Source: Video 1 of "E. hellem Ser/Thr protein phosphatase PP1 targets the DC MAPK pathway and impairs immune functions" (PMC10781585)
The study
The authors infect wild-type C57BL/6 mice, or cultured cells, with the microsporidian Encephalitozoon hellem, an intracellular parasite, and test how dendritic cells (DCs) function afterwards, including phagocytosis, maturation, cytokine expression and antigen presentation.

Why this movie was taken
It is the control in a phagocytosis assay. DCs were isolated from normal, uninfected mice, and GFP-labelled Staphylococcus aureus were added to the culture (20 bacteria per DC according to the figure legend). Companion movies show DCs from the E. hellem group. Green is the fluorescent S. aureus; the DCs carry no stated fluorescent label and appear in the grey image, which looks like transmitted light (not stated for the movie). Single panel, 20 frames, 800 by 800 pixels. Scale bar 2 µm. No clock is printed, and the frame interval, total duration and time after adding bacteria are not given. Which mouse tissue these DCs came from is not stated for this assay.

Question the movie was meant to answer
How do DCs from uninfected mice behave towards the added S. aureus, and where are the bacteria relative to the cells over time?

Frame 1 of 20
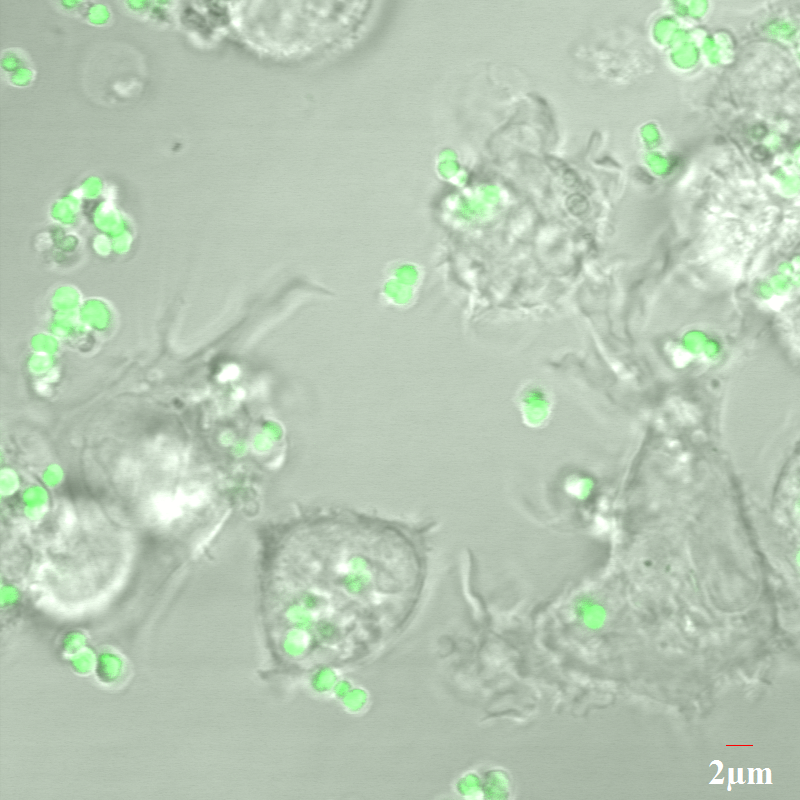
These dendritic cells from uninfected mice have been given GFP-labelled *S. aureus*, and they appear to be engaged with the bacteria already. In other work, DCs capture bacteria through surface receptors that trigger local actin assembly. Membrane wraps the particle and closes into a phagosome, which matures by fusing with endosomes and lysosomes so that bacterial peptides can be loaded onto MHC molecules for T cells. This control tests the first step, capture and engulfment, as the baseline for DCs from *E. hellem*-infected mice.

The cells look adherent and active. Several extend long processes, and the large spread cell has a thin, ruffled margin, the sort of actin-driven membrane that can sweep up particles. The bacteria sit in small clusters, as expected for staphylococci that stay attached after division. Many are still free between cells, while others touch cell edges. A compact, rounded-triangular cell has several GFP-positive bacteria within its outline and a short chain at its border, and the spread cell has a small group over its body. Uptake has therefore probably begun before this frame, although a single image cannot exclude bacteria lying above or below a cell. The free clusters near the processes and ruffles are the ones that could show capture directly.

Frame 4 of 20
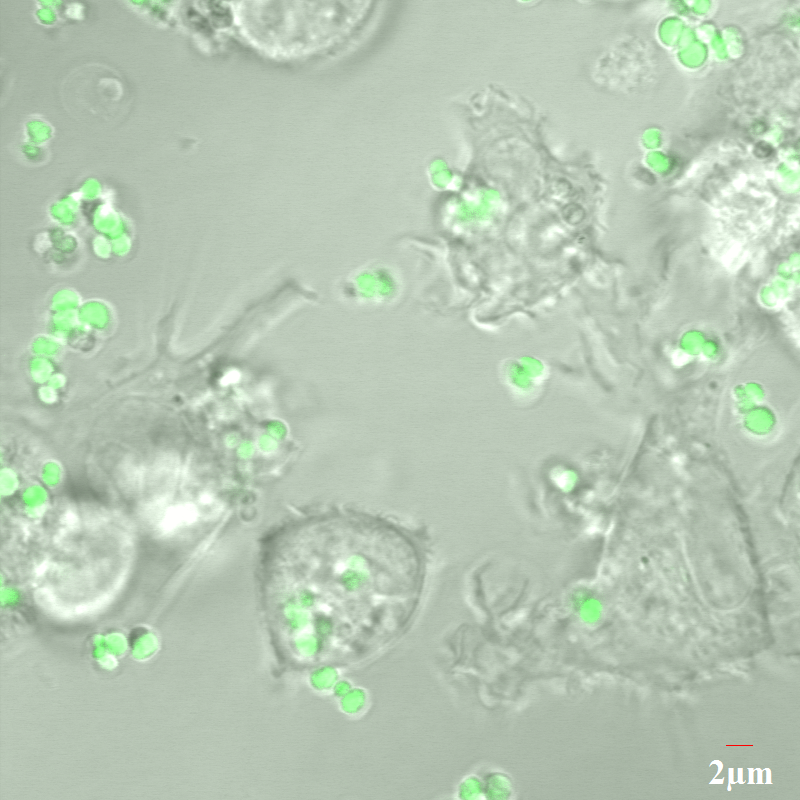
The DCs are actively probing their surroundings, but no new engulfment is visible yet. The ruffled cell remodels its margin fastest: it folds a ruffle along its lower border, pushes a thin process into the space beside it, and spreads the flap at its opposite end into a broader lamella. Rapid actin assembly and retraction probably drive this sampling. The process reaches toward a free cluster but does not touch it.

*S. aureus* has no flagella, so the free clusters that turn and shift between cells are probably moved by Brownian motion and fluid currents. One new group comes into focus beside the narrow end of the large spread cell, probably having settled from above.

By contrast, the GFP-positive groups within the ruffled and compact cells stay with them, shifting only slightly, and the chain at the compact cell's border stays put. This supports internalization or firm attachment over chance overlap, and the border chain appears bound but not engulfed.

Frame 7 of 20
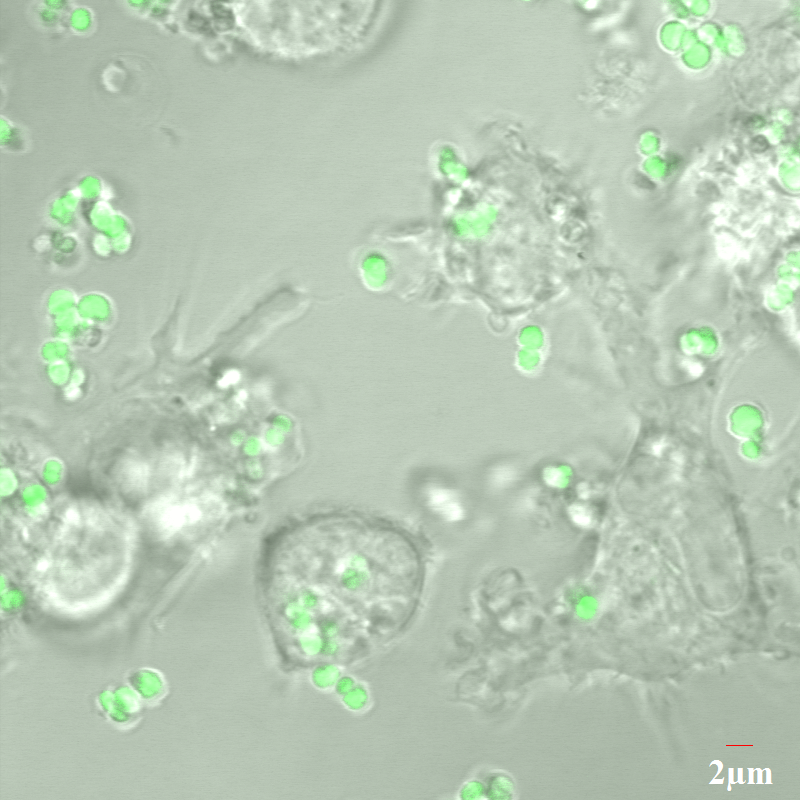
The ruffled DC contracts its body, and the contraction separates the bacteria it has probably swallowed from those it only holds. As its far end draws in, the inner GFP-positive group shifts about 1.5 µm deeper, in step with a round vesicle in the same cell. The chain on its flank does not follow, and a gap opens between the two. Moving with the cell's interior is what phagosomes would do, so this supports uptake of the inner group and surface binding of the flank chain.

The same cell also makes its first contact with free *S. aureus*. A free cluster drifts back toward the side process, which touches it and broadens into a thin flap. No closed cup is visible, so this is contact rather than engulfment. On the other side, its lamella spreads to the narrow end of the large spread cell, where their margins overlap or touch. That second cell folds its forked process into a rounded ruffle, with no bacteria inside.

A free pair beneath the ruffled cell briefly loses its GFP signal while out of focus, then returns, so bacteria away from the focal plane contribute little GFP. The compact cell's border chain remains outside.

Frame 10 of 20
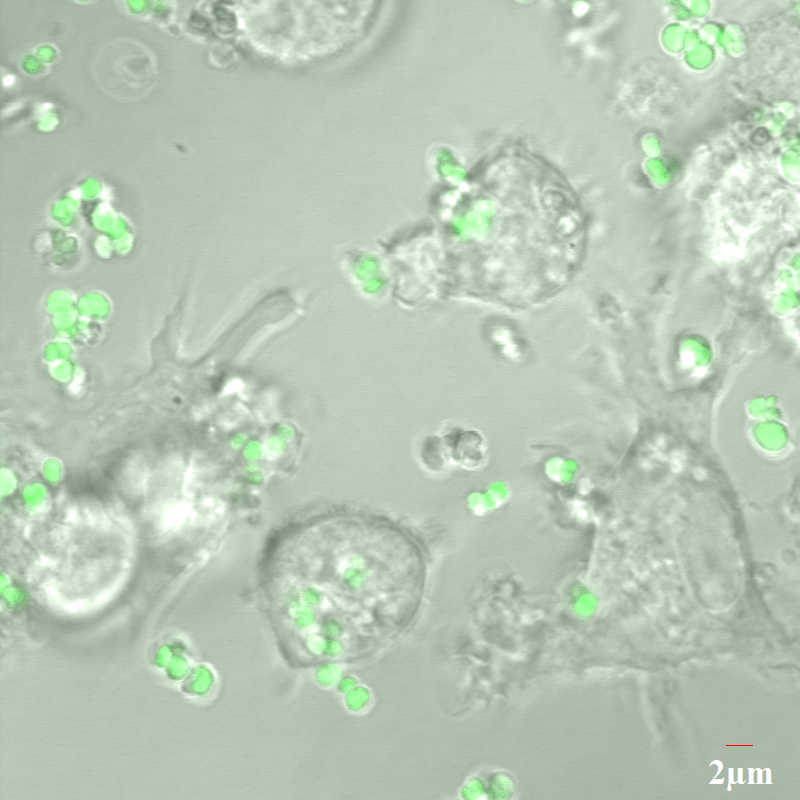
The ruffled DC is switching from spreading to contracting, and its contact with free *S. aureus* loosens. The cluster first lies against the thin flap, but as the flap thickens into a blunt lobe the bacteria slip back about 1.6 µm, leaving at most a slight touch at the lobe's corner. They shift from frame to frame throughout, so they were never firmly tethered. On the other side, the broad lamella withdraws from the large spread cell, a gap reopens, and that flank becomes smooth and rounded. Actomyosin tension and loss of adhesion probably drive this. The flank bacteria and inner GFP group keep their places, which fits binding and uptake.

Between the cells, two clumps that were blurred and dark for GFP come into focus, probably by settling. One shows GFP, while the other stays GFP-negative though its cocci look sharp. Loss of focus therefore cannot explain every GFP-dark clump, and GFP may miss some bacteria, inside or outside cells.

The compact cell is drawing in its lower corner toward the border chain, and its internal GFP-positive groups rearrange slightly as it does so. The chain remains outside.

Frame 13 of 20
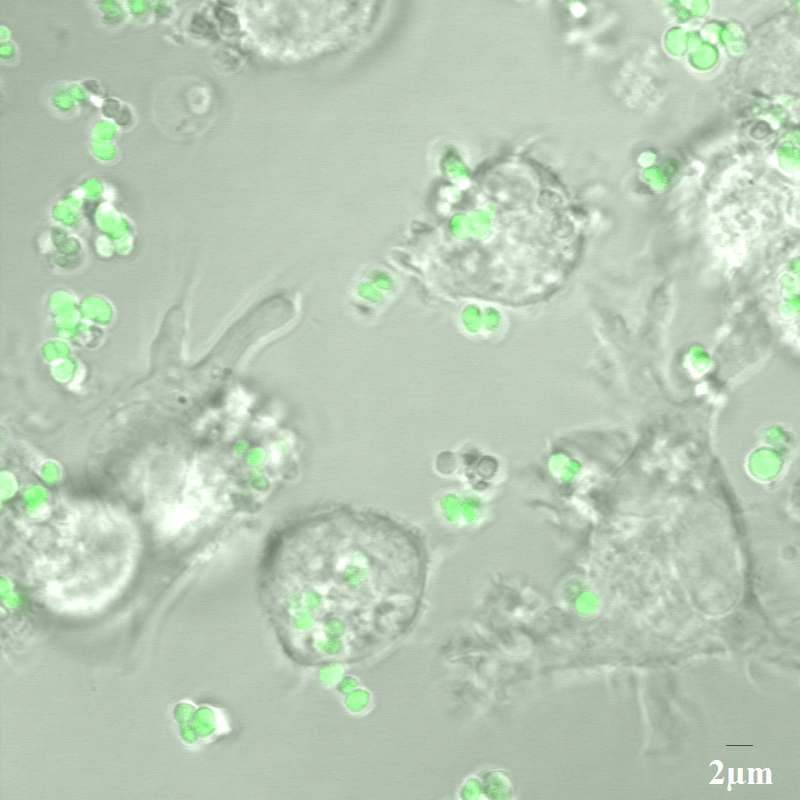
The ruffled DC gives up the free cluster instead of engulfing it. Its blunt lobe shortens to a small ruffled stub while the bacteria stay nearly where they were, and a gap is now open between them. Too few receptors probably engaged to commit the membrane to a cup. In macrophages, ruffles around complement-coated particles are likewise highly dynamic and prone to retract (PMC7948798). The bacteria on the opposite flank and the inner group stay with this cell as it rounds up, so their hold is firmer. The free pair below comes into focus and drifts up to the cell's lower border, with no membrane response yet.

The large spread DC now shows the best candidate for capture. A thin flap fans out from its shoulder, and its rim reaches the GFP-positive pair there. It appears within one or two frames and then persists, which fits local actin assembly around bound bacteria, but a closed phagosome is not visible.

The compact cell loses its last lower corner and becomes nearly round. Its internal groups rearrange only slightly, and its border chain still lies outside the margin.

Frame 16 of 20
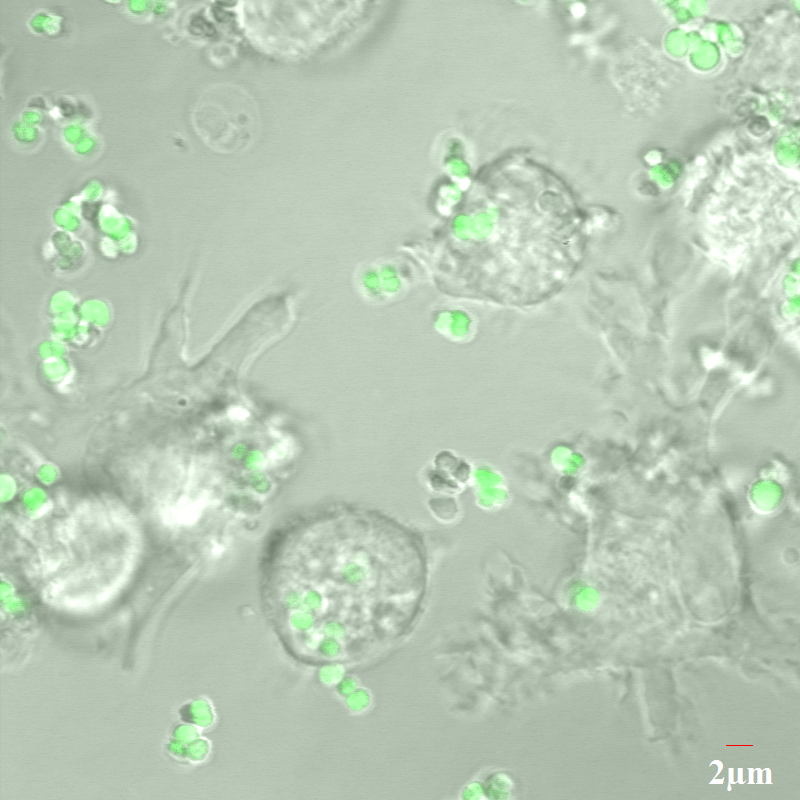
The large spread DC has folded its shoulder flap back without completing the capture I flagged as likely. The thin sheet is still fanned out early in the interval, then collapses into the ruffled cell body. The GFP-positive pair keeps its place at the margin, so it is probably bound, but it is not visibly enclosed. The flap may have been general exploratory ruffling rather than a phagocytic cup. The same cell is redirecting its protrusion, with the forked processes at its narrow end spreading into a folded veil toward the ruffled DC.

Beside that narrow end, one group that had been dimming loses the last of its GFP while refractile spots remain. With refractile material still in place, the bacteria probably tilted out of focus, and nothing here shows killing.

The pair under the ruffled DC leaves the border, then drifts back beneath the cell at another spot, still turning, so touching the membrane did not bind it. On that cell's flank, refractile beads beside the bound bacteria begin to show GFP, so more cocci are held there than GFP first revealed. The compact cell's internal cocci shift only slightly, with its border chain still outside.

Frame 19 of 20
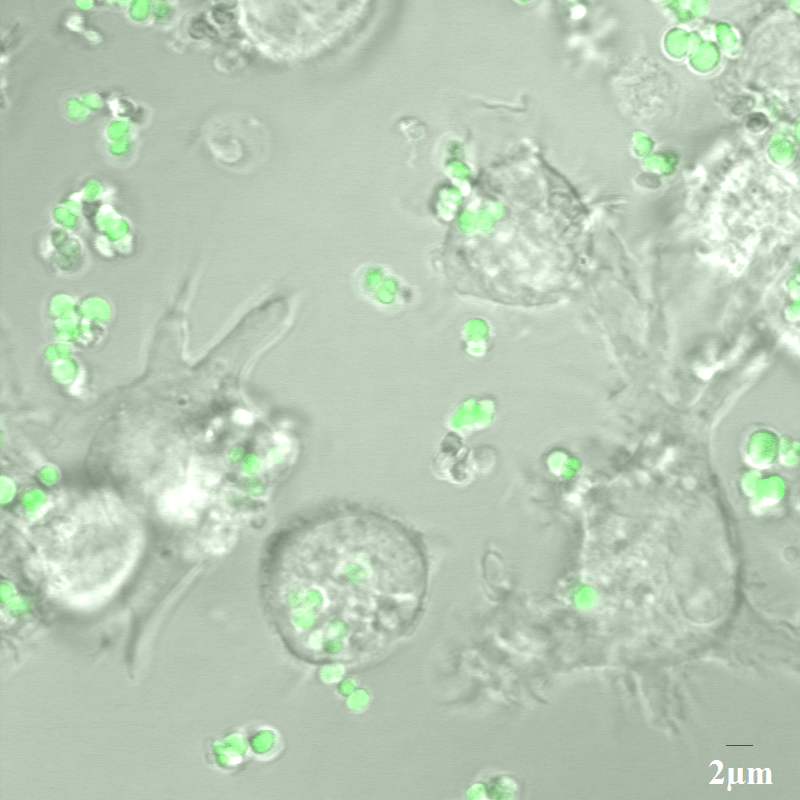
The large spread DC probably completes the reach it had begun, as the folded veil from its narrow end meets the ruffled DC's flank and renews the contact they lost earlier. The ruffled cell answers on that side by turning its small rounded protrusion into a spray of thin processes, while the stub that once touched free *S. aureus* is fully withdrawn. Its far side meanwhile appears to push out a very thin sheet, seen mainly as a sharp folded edge about 3 µm beyond the cell. Actin-driven protrusion is therefore probably exploratory here, since no bacteria lie at the new junction or at that edge. Signalling between the cells is possible but untested.

The flank bacteria stay with the ruffled DC as it narrows, and more of them show GFP. The inner group shifts inward with the retreating margin, as internal cargo would. The shoulder pair stays on the spread DC without enclosure. The compact DC's contents and border chain barely change, so binding alone has not led to visible uptake.

Between the cells, GFP-positive and GFP-negative cocci turn and drift together, probably as one aggregate, reinforcing that GFP misses some bacteria. Another group comes into focus beside the spread DC, probably by settling.

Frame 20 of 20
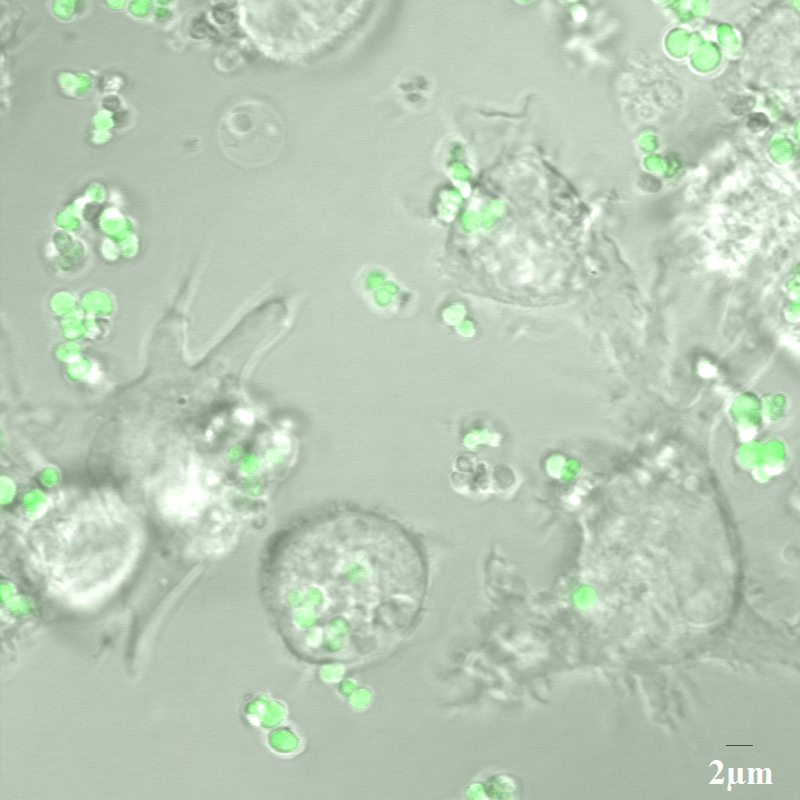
The two DCs keep their renewed contact while the membrane around it turns over from one frame to the next. The ruffled cell pulls its spray of thin processes back into a small bright ruffle, and the adjoining veil refolds without opening a gap. Actin assembly and disassembly fits such short-lived probing. The thin folded edge on its far side persists.

Beside the narrow end of the spread DC, the GFP-positive group that has drifted there since early in the movie shifts about 3 µm and now abuts the cell's process, with the newly settled group touching it from below. No matching protrusion appears, so drift probably brought it there, and binding is unproven. The pair beneath the ruffled DC likewise turns back toward its border without a visible cup.

The ruffled cell's inner group and flank bacteria, the spread cell's shoulder pair, and the compact cell's contents and border chain stay in place. This control therefore ends with probable internalized bacteria, stable surface binding and active sampling, but no complete engulfment seen. The inner groups were present from the start, so most visible uptake probably preceded recording.

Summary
Dendritic cells sample their surroundings with actin-driven ruffles and processes, bind particles through receptors and, in other work, wrap them into phagosomes for antigen presentation. No clock is given, so times are frame numbers. At frame 1, several DCs already carried GFP-positive *S. aureus* within their outlines, and these groups stayed with their cells to frame 20. The strongest sign of uptake came at frames 3 to 7, when the ruffled DC contracted: its inner GFP group moved about 1.5 µm with the cell's interior, while the bacteria on its flank stayed behind. The same cell touched a free cluster with a side flap from frame 5, the cluster slipped back by frame 10, and a clear gap was open by frame 13. The large spread DC fanned a flap to a bacterial pair at its shoulder by frame 13, then folded it back by frame 16 without enclosing the pair. The ruffled DC rounded up, then renewed contact with the spread DC by frame 19. The compact DC rounded up too, but its border chain remained outside throughout. Free bacteria mostly drifted, turned and settled. Probing was therefore vigorous, but contact did not lead to visible engulfment.

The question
The movie answers this partly. DCs from uninfected mice actively probe, and *S. aureus* occupies three positions: free between cells, held at cell borders, and within cell outlines. Frames 1 and 20 show all three. Co-movement separates the last two in the ruffled DC: its inner group travelled with a vesicle in the cell body (frames 3 to 7), and its flank bacteria did not. However, no complete engulfment is visible. Frames 5 to 13 show contact followed by release, and frames 13 to 16 show a flap withdrawing. Single-plane images cannot prove that bacteria are internal, and uptake probably began before recording. GFP also dims in free clusters, by roughly a fifth to a half over the movie, so fading inside cells is no evidence of digestion; bleaching is the likely cause. One field gives no uptake rate, and this control alone cannot show an effect of *E. hellem*.

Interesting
1. The compact DC keeps a chain at its border throughout while carrying several GFP-positive cocci. Uptake may have stalled because of chain geometry, weak opsonization or reduced appetite after earlier uptake. It could also be slow: in macrophages, complement-coated particles can sink in over 10 to 25 minutes, against 2 to 3 minutes for antibody-driven cups (PMC7948798). The persistence is clear; the cause is a guess. Compare opsonized single cocci with chains, using longer, clocked actin imaging and antibody labelling of external bacteria.

2. The same DC loses its angular corners between frames 1 and 13 and stays rounded. This could reflect lost adhesion, early maturation or stress from its bacterial load. The shape change is clear; its link to bacteria is uncertain. Track adhesion markers, CD86 and a viability dye in loaded and unloaded cells.

3. Some sharply focused free cocci lack visible GFP, notably between the cells from frame 8 onward. They may have lost expression, died or been poorly labelled, so GFP could undercount uptake. I am fairly confident that they are GFP-dark, but not why. Counterstain with a DNA dye and anti-*S. aureus* antibody, add a viability stain, and take z-stacks.

